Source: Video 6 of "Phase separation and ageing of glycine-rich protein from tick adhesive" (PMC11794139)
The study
The authors chemically synthesise tick-GRP77, the mature 77-residue form of a glycine-rich salivary protein of the hard tick Ixodes scapularis. They study in vitro how it behaves in salt solutions and on drying, because tick saliva hardens into a cement that anchors the tick to its host.

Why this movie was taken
It is a fluorescence recovery after photobleaching (FRAP) test on an 18 h old sample; a companion movie shows a 0.5 h old one. No cells are present. Condensates were made from 125 µM tick-GRP77 in 1 M Na2HPO4. Green is Oregon Green 488-labelled GRP77, added at 5 mol%, so brightness reports labelled protein. Per the methods, a region of about 1.5 by 0.5 µm inside a condensate is bleached for 2 s at full laser power, then imaged every 5 s. Single panel; the printed clock runs from 0.0 to 512 s; the exact bleach frame is not stated. Scale bar 2 µm.

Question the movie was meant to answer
Does fluorescence in the bleached region change over the following minutes, and if so how much and how fast?

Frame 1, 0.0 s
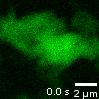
Tick-GRP77, a short salivary protein rich in glycine, has separated from its phosphate solution into protein-dense condensates. A kosmotropic salt such as phosphate competes for water and favours protein-protein contacts; in related glycine-rich proteins, aromatic and arginine side chains supply many of these weak "stickers", and flexible glycine stretches let them rearrange. While those contacts break quickly, the condensate behaves as a liquid. If they become longer-lived or more numerous, it ages toward a gel or solid, a change that could matter for saliva setting into cement. The Oregon Green-labelled fraction, one molecule in twenty, stands in for the rest. Bleaching destroys dye without removing protein, so any refilling of the spot must come from unbleached molecules moving in, and a lasting dark spot would mean they are held in place.

At 18 h the protein forms a connected, irregular mass several micrometres across, with lobes and a concave outline instead of the round shape surface tension gives a relaxed liquid drop. This suggests droplets that met but stopped fusing, although shape alone cannot prove arrest. The brightest lobe holds more labelled protein in the focal plane, through either density or thickness. No sharply bounded bleached spot is evident, so this is probably the pre-bleach state.

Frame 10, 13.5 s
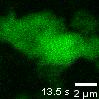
The tick-GRP77 condensate did not visibly change in these 13.5 s. The lobes, the concave outline and the denser central lobe all hold their form, and brightness varies only by noise. No bleached spot has appeared, so this still looks like the pre-bleach baseline.

The steady outline adds modestly to the case for slowed dynamics. In many fluid protein condensates, surface tension rounds up micrometre-sized shapes within seconds to tens of seconds, whereas this mass shows no rounding. The protein network is probably very viscous or gel-like, although adhesion to the glass could also pin the shape.

Constant brightness says nothing yet about single molecules, because labelled proteins trading places would leave the signal unchanged. It does show that routine scanning destroys little dye over this interval, so a sharp local loss later could be attributed to the bleach pulse.

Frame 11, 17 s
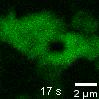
The bleach pulse has destroyed the Oregon Green on tick-GRP77 inside the densest lobe between 13.5 and 17 s, leaving a nearly black oval about 1.5 µm long and 0.9 µm high. The mass keeps its outline, as expected if the dye was lost and the protein stayed in place.

The centre is still almost empty of signal up to a few seconds after the pulse, so few unbleached proteins have reached it. Molecules diffusing freely through a fluid condensate could cross half of the nominal 0.5 µm width within about a second, so exchange here is probably slow, though one early frame cannot separate slow from arrested.

The rest of the bright lobe has also dimmed, mainly next to the oval, and the oval is taller than the nominal region. Stray bleaching light is the likeliest cause, but some bleached protein could have moved outward during the pulse. Recovery should therefore be judged against this dimmer surrounding protein.

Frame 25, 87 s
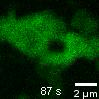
Most tick-GRP77 molecules around the bleached spot are still held in place 70 s later. The oval keeps its size and position, and its rim has neither blurred nor closed inward, as it would if unbleached neighbours were diffusing in. For a spot this small, so little refilling puts the diffusion of most of the protein below roughly 0.001 µm²/s. Its contacts are probably numerous or long-lived enough to form a gel-like network, although an extremely viscous liquid is not yet excluded.

The interior has lifted slightly, from nearly black to very dim, without a clear front advancing from the rim. A small mobile fraction could be moving through the network, but recovery of dye from a reversible dark state, or a slight focus change, could look the same.

The surrounding protein holds its brightness and outline, so ongoing scan bleaching is not obviously hiding a large recovery. The stable rim also weakens the earlier idea that bleached protein spread outward during the pulse; stray light fits better.

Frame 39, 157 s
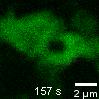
Most tick-GRP77 molecules remain held in place about 140 s after the pulse, but a little signal is still returning. The bleached oval keeps its position and fairly steep rim, while its core rises from about 5% to 7% of its pre-bleach level, measured against distant protein. The longer observation keeps the estimate low: diffusion of most of the protein is probably below a few ten-thousandths of a µm²/s, since anything faster should have filled more of the spot.

The slight early lift inside the oval has therefore continued, only more slowly. Three processes could give so small a rise: all chains creeping inward very slowly, a small mobile fraction moving through an otherwise fixed network, or dye returning from a dark state. Reversible dark states are known to mimic recovery with fluorescent proteins (PMC4169462); whether Oregon Green does so here is a guess.

The surrounding mass keeps its lobes and concave edges, so the protein network neither flows nor rounds up to close the spot. Its brightness is nearly steady, so fading is not hiding a large recovery. A gel-like network, held by long-lived contacts, remains the likeliest explanation.

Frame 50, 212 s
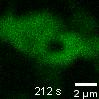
Most tick-GRP77 molecules still have not exchanged across the bleached boundary about 195 s after the pulse, although the slow return goes on. The core of the oval has climbed from about 7% to 10% of its pre-bleach level relative to distant protein, and the area that has lost more than half its signal has shrunk by several per cent. The softer upper and left rim at 212 s fits that small change, but is too close to the variation between frames to prove inward diffusion.

The surrounding protein has dimmed by about 15% since 157 s, including the faint material below the lobe, while the outline holds. The mass had kept almost all its brightness through the preceding 140 s of identical scanning, so a focus or illumination shift explains this better than cumulative scan bleaching; protein leaving the condensate would not obviously dim everything together. Part of the loss of contrast comes from this dimming, but the core also gained signal while its surroundings lost it, so some recovery is probably real.

The persistent oval continues to favour a gel-like network whose contacts rarely release over minutes, with a small mobile fraction or very slow diffusion supplying the return. An extremely viscous liquid remains possible.

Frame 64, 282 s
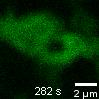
Most tick-GRP77 molecules are still caged in the network about 265 s after the pulse, and the return of signal has slowed. The bleached oval stays at the same place within the lobe with a dark core at roughly 11% of its pre-bleach level relative to distant protein, hardly higher than at 212 s. Single frames lighten and darken around that value, so the lighter look at 282 s is not a step. The rim has not advanced measurably in this interval.

The surrounding protein stays about as bright as at 212 s, so fading is not masking recovery. Uniform slow diffusion should go on filling the core at nearly the same pace; slowing this early fits a small mobile fraction, or dye returning from a dark state, somewhat better. The noise is too large to decide.

If the condensate were a simple liquid, holding a 77-residue protein this still would probably require a viscosity several hundred thousand times that of water. Long-lived contacts that tether each chain to several neighbours are a likelier explanation, though this spot alone cannot prove it.

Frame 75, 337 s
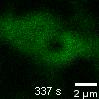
Most tick-GRP77 molecules remain held in the network about 320 s after the pulse. The bleached oval keeps its dark core and place in the lobe, although the core has crept up to about 14% of its pre-bleach level relative to distant protein. Because it is written into the protein itself, the oval also serves as a strain mark: it has not visibly stretched, sheared or drifted relative to the lobe, so the condensate shows no detectable internal flow or creep. Refilling by any route, whether from the sides, from above or below the focal plane, or from protein in the surrounding solution, has been slight.

The whole mass is dimmer at 337 s, mostly after 327 s, while its outline holds. Such an abrupt, shared loss fits a focus shift or weaker illumination better than gradual scan bleaching or protein escape. The oval looks much shallower at 337 s mainly because its surroundings dimmed, so this frame should not be read as a burst of recovery.

Long-lived, multivalent contacts remain the likeliest cause, but an extremely viscous liquid could still look this static.

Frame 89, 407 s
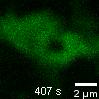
Most tick-GRP77 molecules still have not exchanged about 390 s after the pulse. The bleached oval keeps its dark core and its place in the lobe, with the core near 14% of its pre-bleach level relative to distant protein. If all the protein moved equally, this would correspond to diffusion of only about one to two ten-thousandths of a µm²/s.

The surrounding protein dimmed further to a minimum at 342 s, then regained most of what it had lost within about 10 s, with a little more by 407 s and an almost unchanged outline. Destroyed dye does not return, so that dip was neither scan bleaching nor protein escape; a brief focus or illumination shift fits. The core kept its own brightness while its surroundings dipped, as if blur had spilled neighbouring light into it, and the contrast across its rim then returned. This supports the earlier reading that the shallow look at 337 s was not a burst of recovery.

The mobile fraction must therefore be small if it moves quickly. Long-lived contacts between chains remain the likeliest restraint, with an extremely viscous liquid still possible.

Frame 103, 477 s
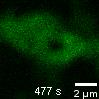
Most tick-GRP77 molecules remain held in the network about 460 s after the pulse. The bleached oval keeps its dark core and place in the lobe, and the core stays near 15% of its pre-bleach level relative to distant protein, little changed since 407 s. The oval looks slightly smaller at 477 s, but its apparent size and depth vary this much between neighbouring frames, so a fresh step of inward diffusion is not established. The mass also keeps its outline, with no visible flow or rounding.

The near-plateau fits a small mobile fraction that has largely exchanged, leaving a held majority, better than equal slow movement of every chain; noise leaves both open. Even if all chains moved equally, diffusion would be only about one to two ten-thousandths of a µm²/s, which keeps tethering by long-lived contacts plausible. Individual contacts could still break and re-form quickly, provided enough others hold each chain in place.

This movie shows near-arrest at 18 h but not when it arose. Attributing it to ageing requires the 0.5 h sample to recover faster or further, and extending it to cement in the tick would be a guess.

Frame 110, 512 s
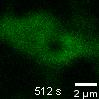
Most tick-GRP77 molecules remain locked in place to the end of the movie, about 495 s after the pulse, but the spot is not wholly unrecovered. The core ends near 16% of its pre-bleach level relative to distant protein, up from about zero, and a few per cent of that may be blur. The smaller look of the oval at 477 s largely reversed within about 10 s, although over the whole movie the area that has lost more than half its signal shrank slowly by about a fifth.

The rise would be half complete at roughly 3 min if it is levelling off, a weak estimate because the plateau is noisy. The steady outline and undistorted oval show that the mass did not flow measurably. Together these favour a gel-like network in which long-lived contacts hold most chains and a minority, or very slow movement of all, supplies the return.

The intense pulse could itself have crosslinked protein in the spot. In the companion 0.5 h movie, however, a spot given the same nominal pulse recovers to about 70% relative to the rest of its droplet by 400 s, which argues against crosslinking as the main cause and supports ageing.

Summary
Tick-GRP77 had condensed from phosphate solution into a connected, protein-dense mass, and by 18 h most of its molecules exchanged places very little over minutes. At 0.0 and 13.5 s the mass kept lobes and concave edges, with no rounding by surface tension. Between 13.5 and 17 s the pulse destroyed Oregon Green in the densest lobe, leaving a nearly black oval about 1.5 by 0.9 µm in a wider dimmed halo. Signal crept back: the core stood at about 5% of its pre-bleach level, relative to distant protein, at 87 s, 10% at 212 s, 14% at 407 s and 16% at the end. A dark core was still there at 512 s. The surrounding protein held its brightness to about 150 s, then dimmed by about a third overall, with a brief, largely reversed dip deepest at 342 s, so focus or illumination shifts probably added to scan bleaching. The stable outline and undistorted oval show no measurable flow. Long-lived contacts between many chains, forming a gel-like network with at most a minority of mobile chains, are the likeliest explanation. An extremely viscous liquid remains possible.

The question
Labelled tick-GRP77 recovers only slightly in the bleached region: about 12–16% of its pre-bleach level over about 495 s, allowing a few per cent for blur. The 13.5 and 17 s frames bracket the bleach, and 87, 212, 407 and 512 s show the slow rise within a persistent dark core. The rise would be half complete at roughly 3 min if it is levelling off, but the plateau is too noisy to fix this. Equal movement of all chains at about 0.00015 µm²/s, or a small faster fraction beside a held majority, could each produce it; slow return of dye from a dark state could add to it. In the companion 0.5 h movie the spot recovers from about 10% to 70% relative to its droplet, with a half-time near 110 s. The spot here is wider, which slows refilling, but the fresh protein's estimated mobility should still have returned its core to about half, so size alone does not explain the difference. One spot at each age cannot show whether this is general.

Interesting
1. The protein mass keeps an irregular, lobed outline throughout, whereas the 0.5 h droplet is nearly round yet keeps a notch for minutes. Droplets may have stuck together but gelled before fusing fully. I am moderately sure the shape is arrested and unsure how it formed. Imaging assembly from 0 to 18 h, on adhesive and non-adhesive glass, would separate gelation from surface pinning.

2. Protein next to the oval, especially within the lobe on its left side, is dimmer after the pulse than before. The fresh droplet, whose protein is more mobile, shows a narrower halo, so chains crossing the beam during the pulse are an unlikely cause; light spread or scattered within the irregular aged mass fits better. Confidence is moderate. Chemically fixed round and irregular condensates given the same pulse would test it.

3. The lobes differed in brightness before the bleach, and the unbleached part of the bright lobe stayed about 10% brighter than distant protein from just after the pulse to the end. They may differ in protein density, as in a patchy gel, or merely in thickness. Confidence in a density difference is low. Confocal stacks or quantitative phase imaging would measure density, and FRAP in each lobe would show whether mobility differs.

